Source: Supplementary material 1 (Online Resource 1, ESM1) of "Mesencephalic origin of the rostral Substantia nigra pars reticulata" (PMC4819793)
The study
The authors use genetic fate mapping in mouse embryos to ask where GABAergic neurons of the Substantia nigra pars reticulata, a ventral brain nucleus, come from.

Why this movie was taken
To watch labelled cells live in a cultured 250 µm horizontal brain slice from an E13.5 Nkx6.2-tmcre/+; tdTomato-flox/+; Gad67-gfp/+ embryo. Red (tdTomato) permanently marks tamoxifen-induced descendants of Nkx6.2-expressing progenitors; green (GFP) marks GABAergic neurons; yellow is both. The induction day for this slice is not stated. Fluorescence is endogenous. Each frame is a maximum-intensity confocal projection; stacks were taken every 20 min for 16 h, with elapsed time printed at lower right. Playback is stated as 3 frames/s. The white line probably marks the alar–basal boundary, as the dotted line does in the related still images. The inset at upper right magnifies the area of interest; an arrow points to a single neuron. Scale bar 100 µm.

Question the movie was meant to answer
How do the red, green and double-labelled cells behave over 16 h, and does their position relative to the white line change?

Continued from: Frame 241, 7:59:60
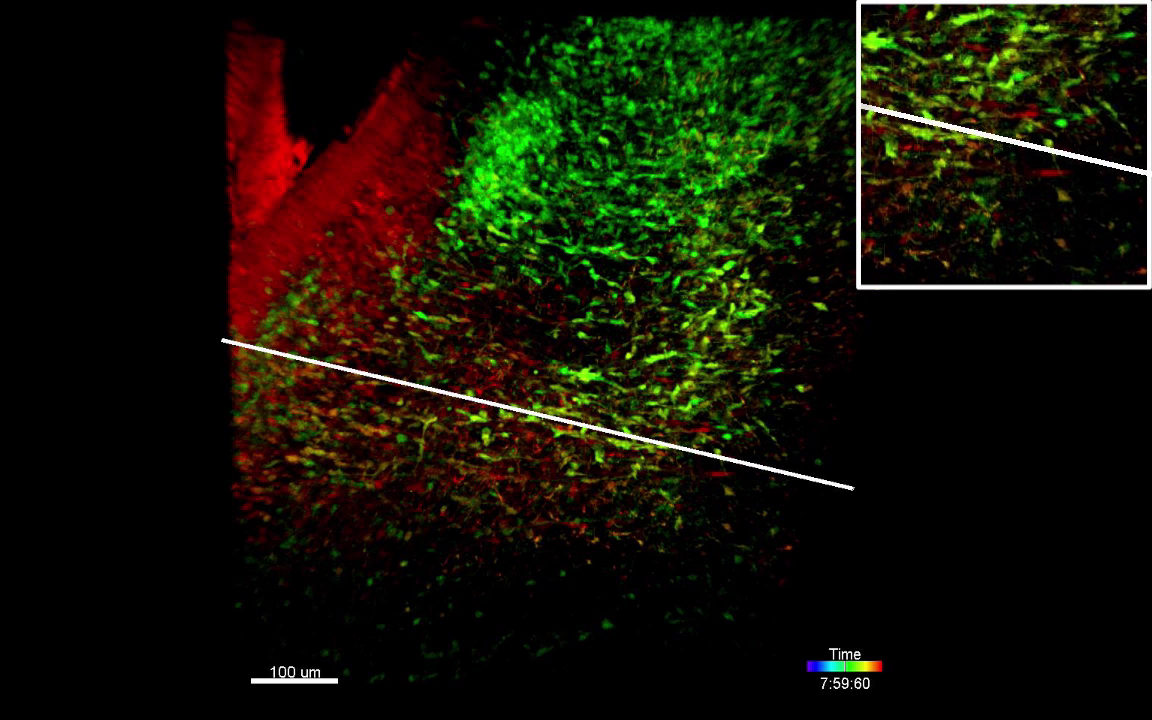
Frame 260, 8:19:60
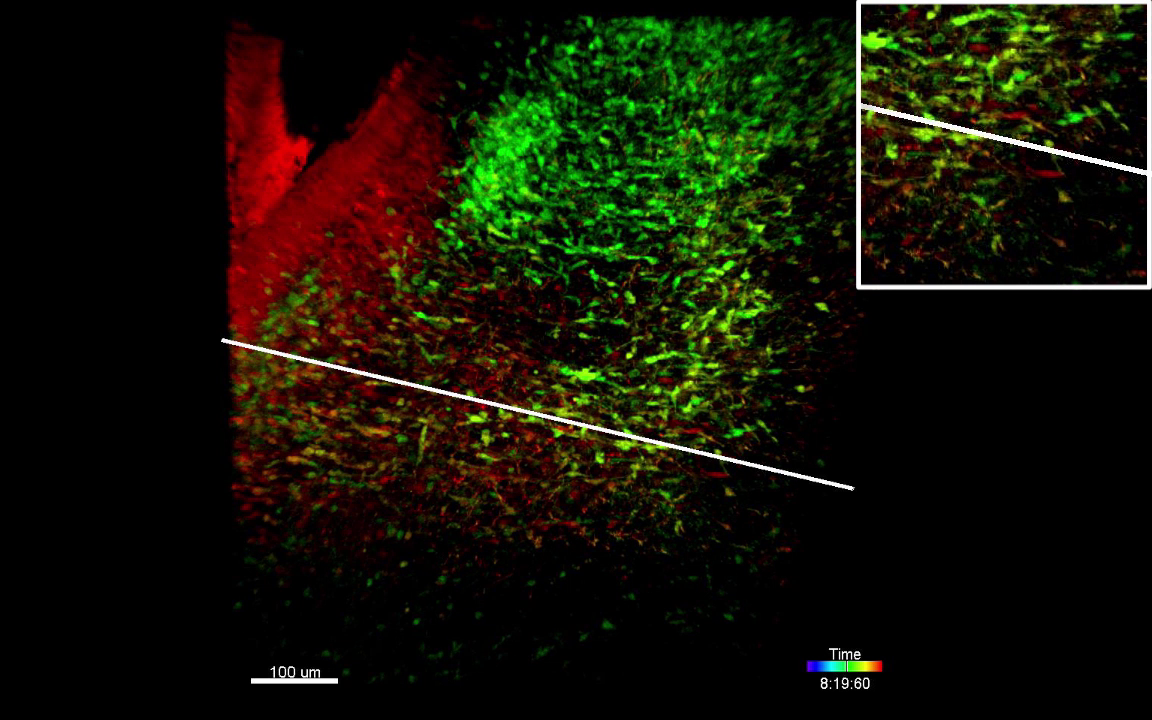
Individual neurons keep probing and reshaping without a group advance; with only one new stack, the order of changes within these 20 minutes is unknown. At the outer part of the line, the double-labelled neuron keeps its rounded body at the near edge while the process it sends beyond becomes thicker and clearer. A second double-labelled spindle lies behind it, also pointing toward the line. The neuron deep in the far territory moves on by only about 5 µm.

The tdTomato-positive, GFP-negative cell just beyond the line stays almost in place, but its ventricular-side end tapers into a faint process tilted toward the line. It is probably preparing another move. On the near side, a rounded GFP-positive cell becomes elongated with little net displacement, which fits a resting neuron regaining polarity.

Nearer the ventricle, the forked double-labelled profile now looks like a single, straighter and thicker one. It may have withdrawn a branch, as interneurons elsewhere do when choosing a direction, but the fork may also have been overlapping cells. One tdTomato-positive body reappears at the inset's far edge, with no path from the line.

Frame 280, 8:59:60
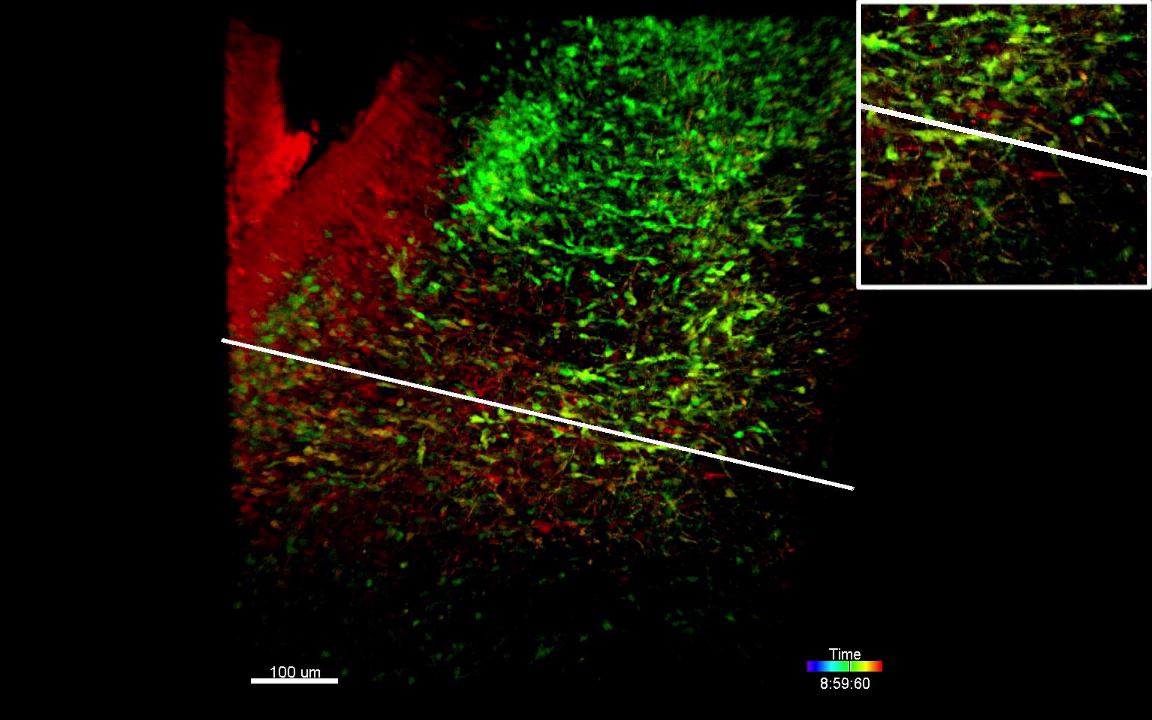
The double-labelled neuron deep in the far territory keeps travelling. Between 8:19:60 and 8:59:60 its body moves from about 87 to 101 µm past the line and bends outward, roughly 17 µm in all, while the tissue slides less than 1 µm. So at least one probable Nkx6.2-lineage GABAergic neuron migrates deeper, although its entry was not seen. Beside its former position, GFP-positive and double-labelled profiles form a star with thin arms pointing in several directions. This could be one neuron exploring around itself or several overlapping cells.

At the outer part of the line, the neuron with the process beyond it keeps its cell body at the near edge, as if anchored while probing. Just beyond the middle of the inset's line, double-labelled neurons lengthen into a more continuous strand nearly parallel to it, so this outgrowth does not lead deeper.

The tdTomato-positive, GFP-negative cell makes a small move of about 6 µm toward the ventricular side. Its bulk gathers at that end with a thin tail behind, so the earlier tapering did precede a short step. No group advance has occurred.

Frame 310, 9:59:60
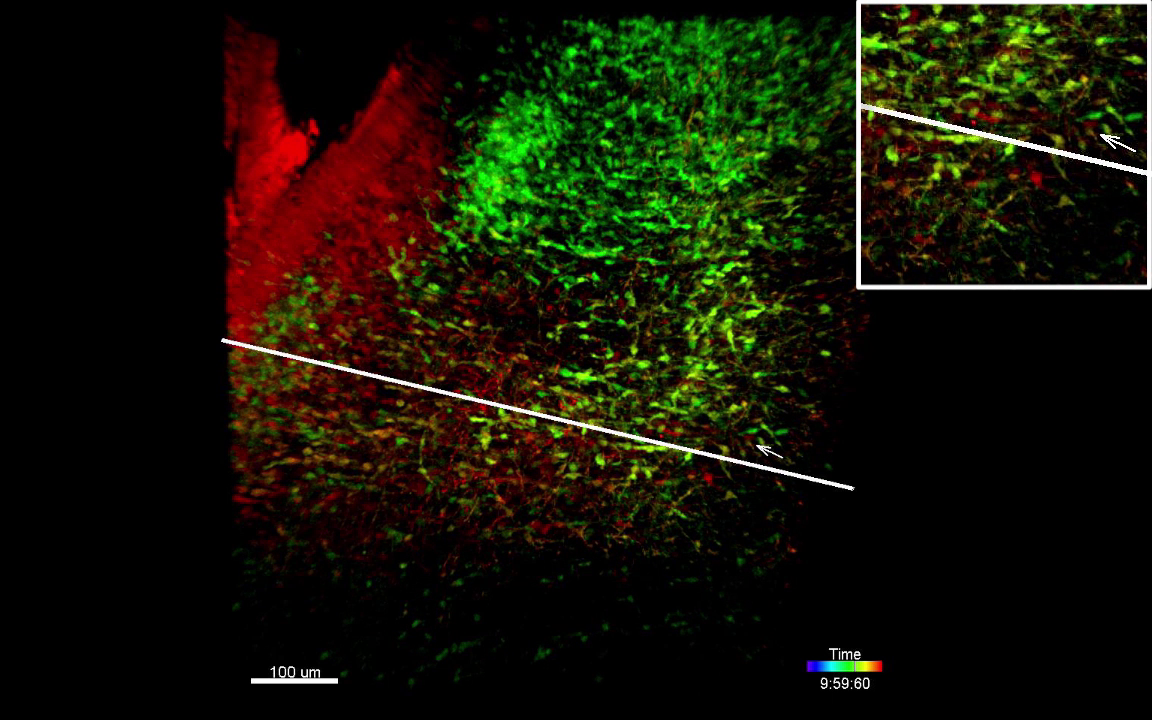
Several neurons are now moving or preparing to move beyond the white line. In the far territory the star resolves into separate cells: a GFP-bright, weakly tdTomato-positive body leaves its centre and travels about 15 µm outward and deeper, while a double-labelled arm stays behind and lengthens. The deeper double-labelled neuron shifts outward by about another 15 µm, then pauses about 102 µm past the line with a long, thin process trailing behind it.

At the outer part of the line, the process already spanning it thickens by 9:59:60, and a second double-labelled neuron bends in behind the cell body at the near edge. The first is probably about to pull its body across. The arrow appears by 9:39:60 and by 9:59:60 marks a small double-labelled profile about 20 µm short of the line; the arrow itself shifts roughly 10 µm outward and slightly toward the line, suggesting an approach.

Just beyond the line, the continuous double-labelled strand partly gives way to shorter, rounder profiles, perhaps as processes retract. The tdTomato-positive cell becomes compact and angular and shifts only about 6 µm. No group advance has occurred.

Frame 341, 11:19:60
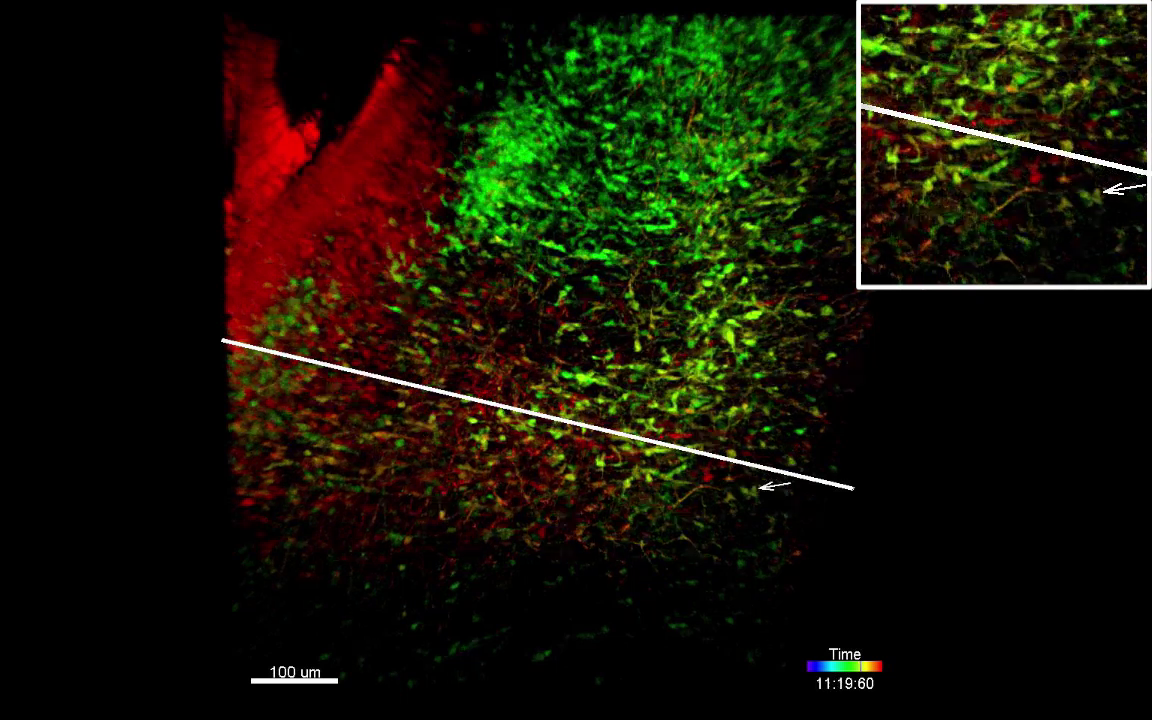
Two double-labelled neurons now enter the territory beyond the white line. The first had kept its body at the near edge with a process across. By 10:19:60 a body lies on that process about 20 µm beyond, tapering ahead, so it has probably been pulled roughly 25 µm forward; the second neuron now occupies the near edge. The first advances another 10 µm by 11:19:60.

The arrowed neuron already carries both labels, so Nkx6.2 ancestry is likely. It waits about 20 µm short of the line until 10:19:60, is at the line at 10:39:60, about 17 µm beyond at 10:59:60 and nearly 30 µm beyond at 11:19:60, beside the first. Another double-labelled neuron lay close to the line nearby, so its identity between stacks rests partly on the arrow. Steps of about 20 µm per 20 minutes, then half that, fit saltatory migration. The tissue slides under 2 µm and the tdTomato-positive cell barely moves, so drift cannot explain either crossing.

Deeper in, the GFP-bright neuron from the star travels about 24 µm further outward, while the arm it left becomes a long, curved double-labelled fibre. Entry is still cell by cell.

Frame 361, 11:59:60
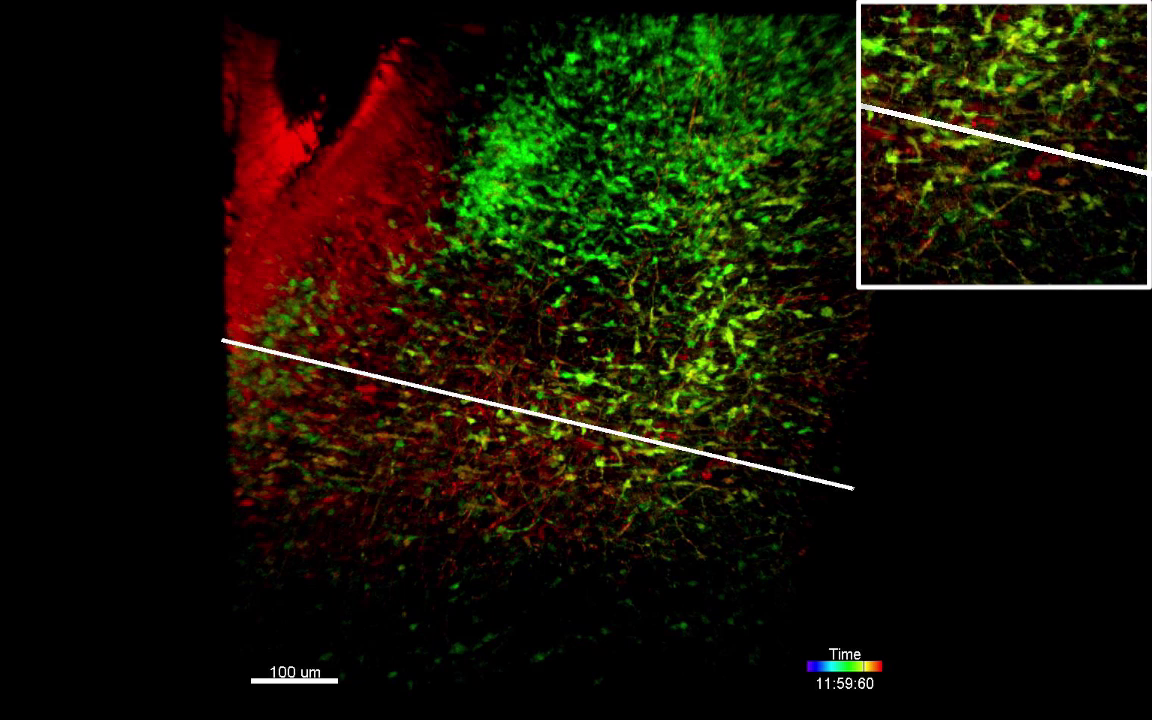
After crossing, the two double-labelled neurons pause side by side. The arrow marks almost the same place at 11:39:60 as at 11:19:60; by 11:59:60 it is gone, but a touching pair of double-labelled bodies remains about 30 µm past the white line. The arrowed neuron is probably one of them, although the two can no longer be separated with confidence. The triangular double-labelled neuron next to them also stays. These cells have therefore ended their fast phase without returning.

Other neurons beyond the line display longer processes. Thin double-labelled strands, several directed obliquely away from the line, become clear by 11:39:60 and persist, alongside the curved fibre. Exploratory leading processes or early axons would look like this, though overlapping fibres could mimic branching. The GFP-bright neuron that had been travelling outward nearly stops. Nearer the ventricle, about 140 µm past the line, a GFP-positive neuron with a curved process becomes distinct.

On the near side, roughly 100 µm from the line, a pear-shaped double-labelled neuron keeps its body in place with its process pointing away from the line. The tdTomato-positive cell near the line is almost stationary. No group advance has occurred.

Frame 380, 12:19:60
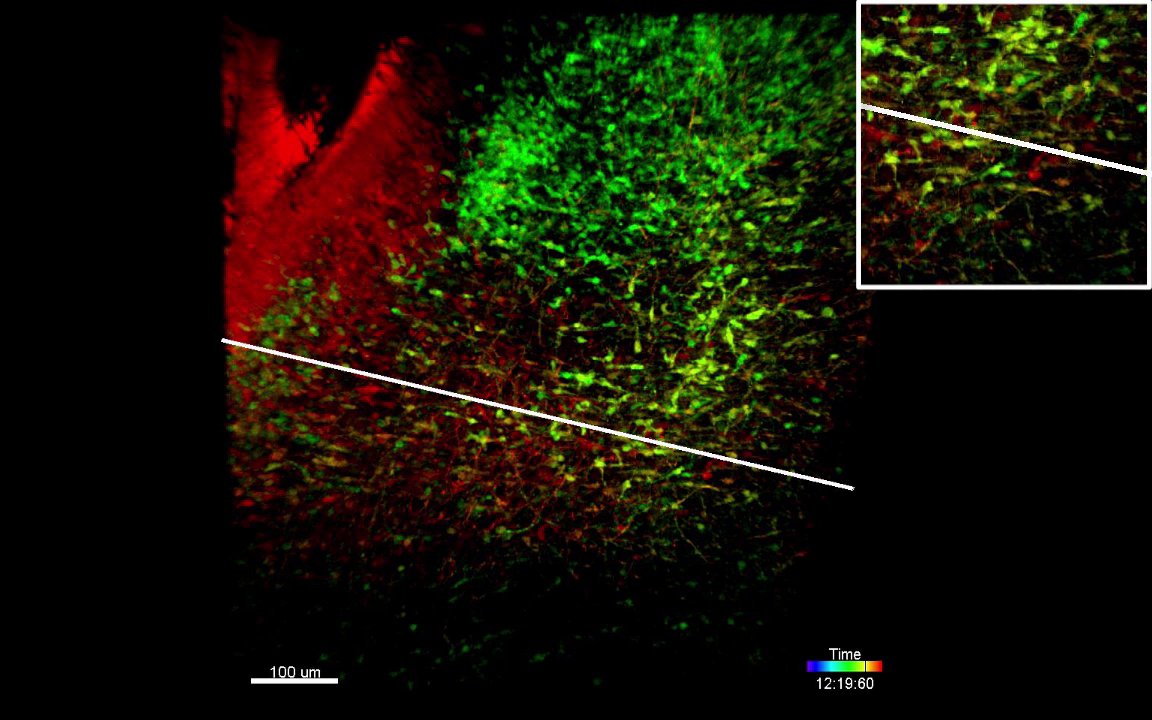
The neurons remain motile individually, with no further crossing established in this single 20-minute step. The double-labelled pair that includes the arrowed neuron's last position stays about 33 µm past the white line, so the neurons that crossed have remained there. On the near side, the pear-shaped double-labelled neuron keeps its body in place with its process still directed away from the line, so it shows no approach. A neighbouring neuron draws its body back along its own process, away from the line, a reminder that movement here is not all in one direction.

Beyond the line, the long curved double-labelled strand becomes fainter and more broken, and some oblique strands thin out, while other fine processes persist. Neurons may be withdrawing or redirecting exploratory processes, but many near-side profiles sharpen in the same stack, so a change in sampled depth could also explain this.

The compact tdTomato-positive cell changes outline slightly but stays put, and the ventricular wall and GFP-only group hold their places.

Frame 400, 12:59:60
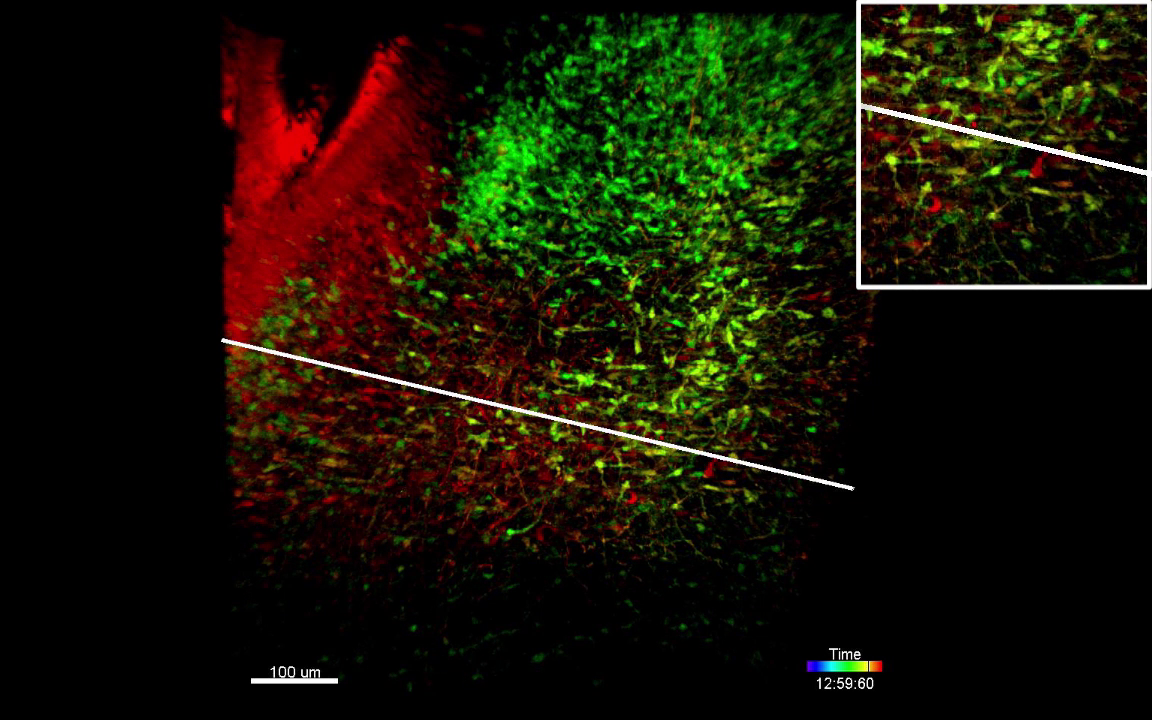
Labelled neurons change shape more than they travel. The tdTomato-positive, GFP-negative cell just beyond the outer part of the white line turns from compact to a tapered wedge pointing back toward the line in the second 20 minutes, while its base barely moves. It is probably repolarizing after its long pause, perhaps to turn back.

Deeper in, the GFP-positive neuron about 140 µm past the line, nearer the ventricle, brightens strongly by 12:59:60, and its body shifts roughly 8 µm along its curved process. It was already present, so it is not a new arrival; its movement is outward, not deeper. A tdTomato-positive body about 70 µm past the line becomes bright only in the last stack and shows no path from the line, so it may have risen from another depth. A GFP-positive neuron in the far territory also displays clearer radiating processes, as a cell exploring or settling would.

On the near side, the pear-shaped neuron lengthens slightly without advancing. The pair beyond the line stays in place, and no new crossing is established.

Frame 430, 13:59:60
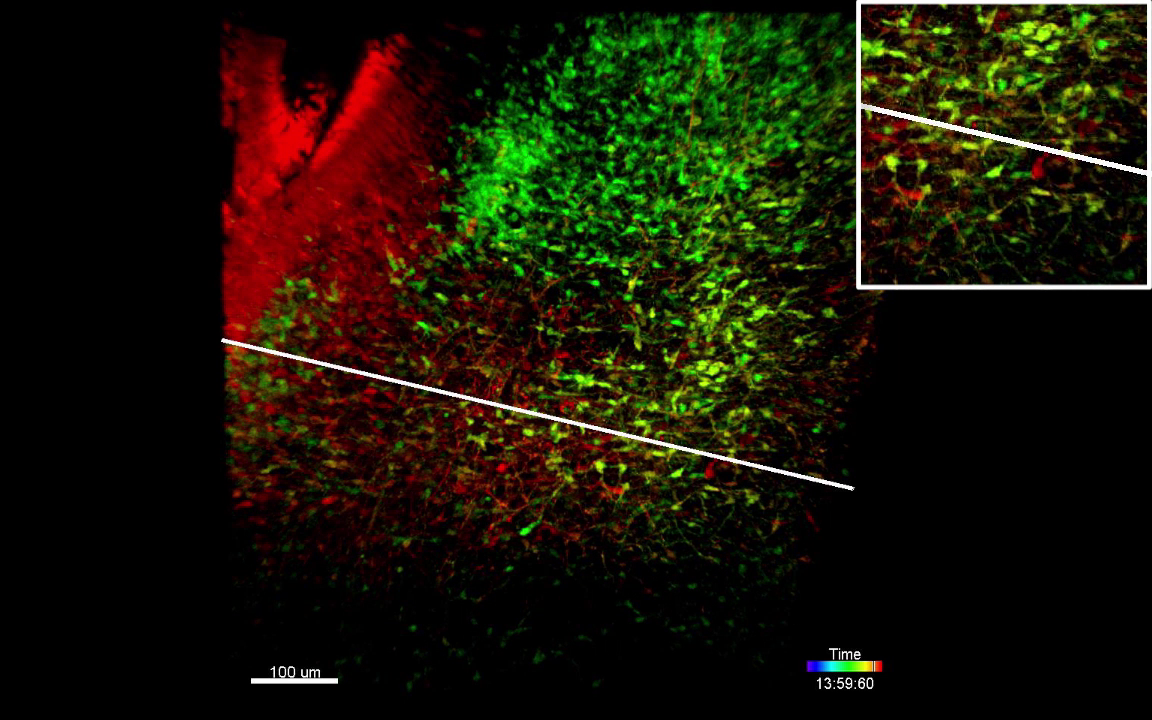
Labelled neurons already beyond the white line are moving within that territory, mostly without going deeper. The deeper tdTomato-positive body stays put for 20 minutes, stretches and shifts roughly 20 µm between 13:19:60 and 13:39:60, then pauses. It travels toward the ventricular side, mostly along the line. Such a late, abrupt step fits saltatory migration.

The curved GFP-positive neuron nearer the ventricle jumps about 16 µm by 13:19:60 and then holds, with a compact body. It moves into the long, thin process that points back toward the line, so this is its leading process; the step takes it outward and about 5 µm closer to the line.

At the outer part of the line, the double-labelled neuron that has sat at the near edge for hours shows a faint process beyond the line by 13:59:60, perhaps starting to probe. The wedge-shaped tdTomato-positive cell barely moves, so its repolarization led to no turn.

On the near side, a cluster of double-labelled neurons becomes rounder, as pausing cells might. A small, round tdTomato-positive body, brightest at 13:39:60, appears at the edge of the GFP-only group, perhaps from another depth.

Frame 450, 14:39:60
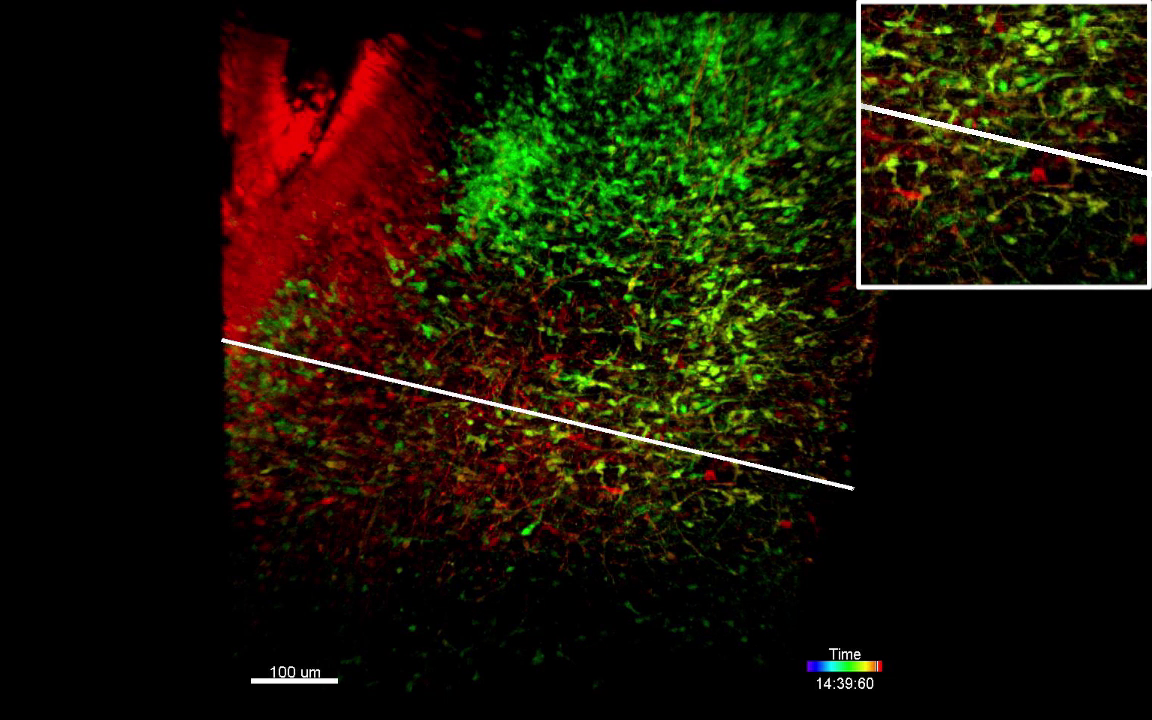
Another double-labelled neuron probably begins to enter the territory beyond the white line. At its outer part, the process reaching beyond thickens from about 4 to 6–7 µm and curves, while the body that had sat at the near edge is gone from there by 14:39:60. The cell body may be moving into the process beneath the drawn line, but no separate body appears beyond it, so a change in depth is also possible.

The pair of neurons left by the earlier crossings stays about 37 µm past the line, and the triangular neuron beside it, with the pair, gains longer, branched processes. They are probably exploring for direction or beginning to extend neurites, although overlapping fibres could look similar. On the near side, the rounded double-labelled cluster loses its compact look and nearby neurons display slender, partly branched processes, probably regaining polarity.

The wedge-shaped tdTomato-positive cell rounds up with only a few micrometres of movement, and the deeper one continues its pause. The curved GFP-positive neuron nearer the ventricle also holds its place. A tdTomato-positive body reappears at the inset's far edge, near where one appeared earlier, so it may be a resident cell changing depth.

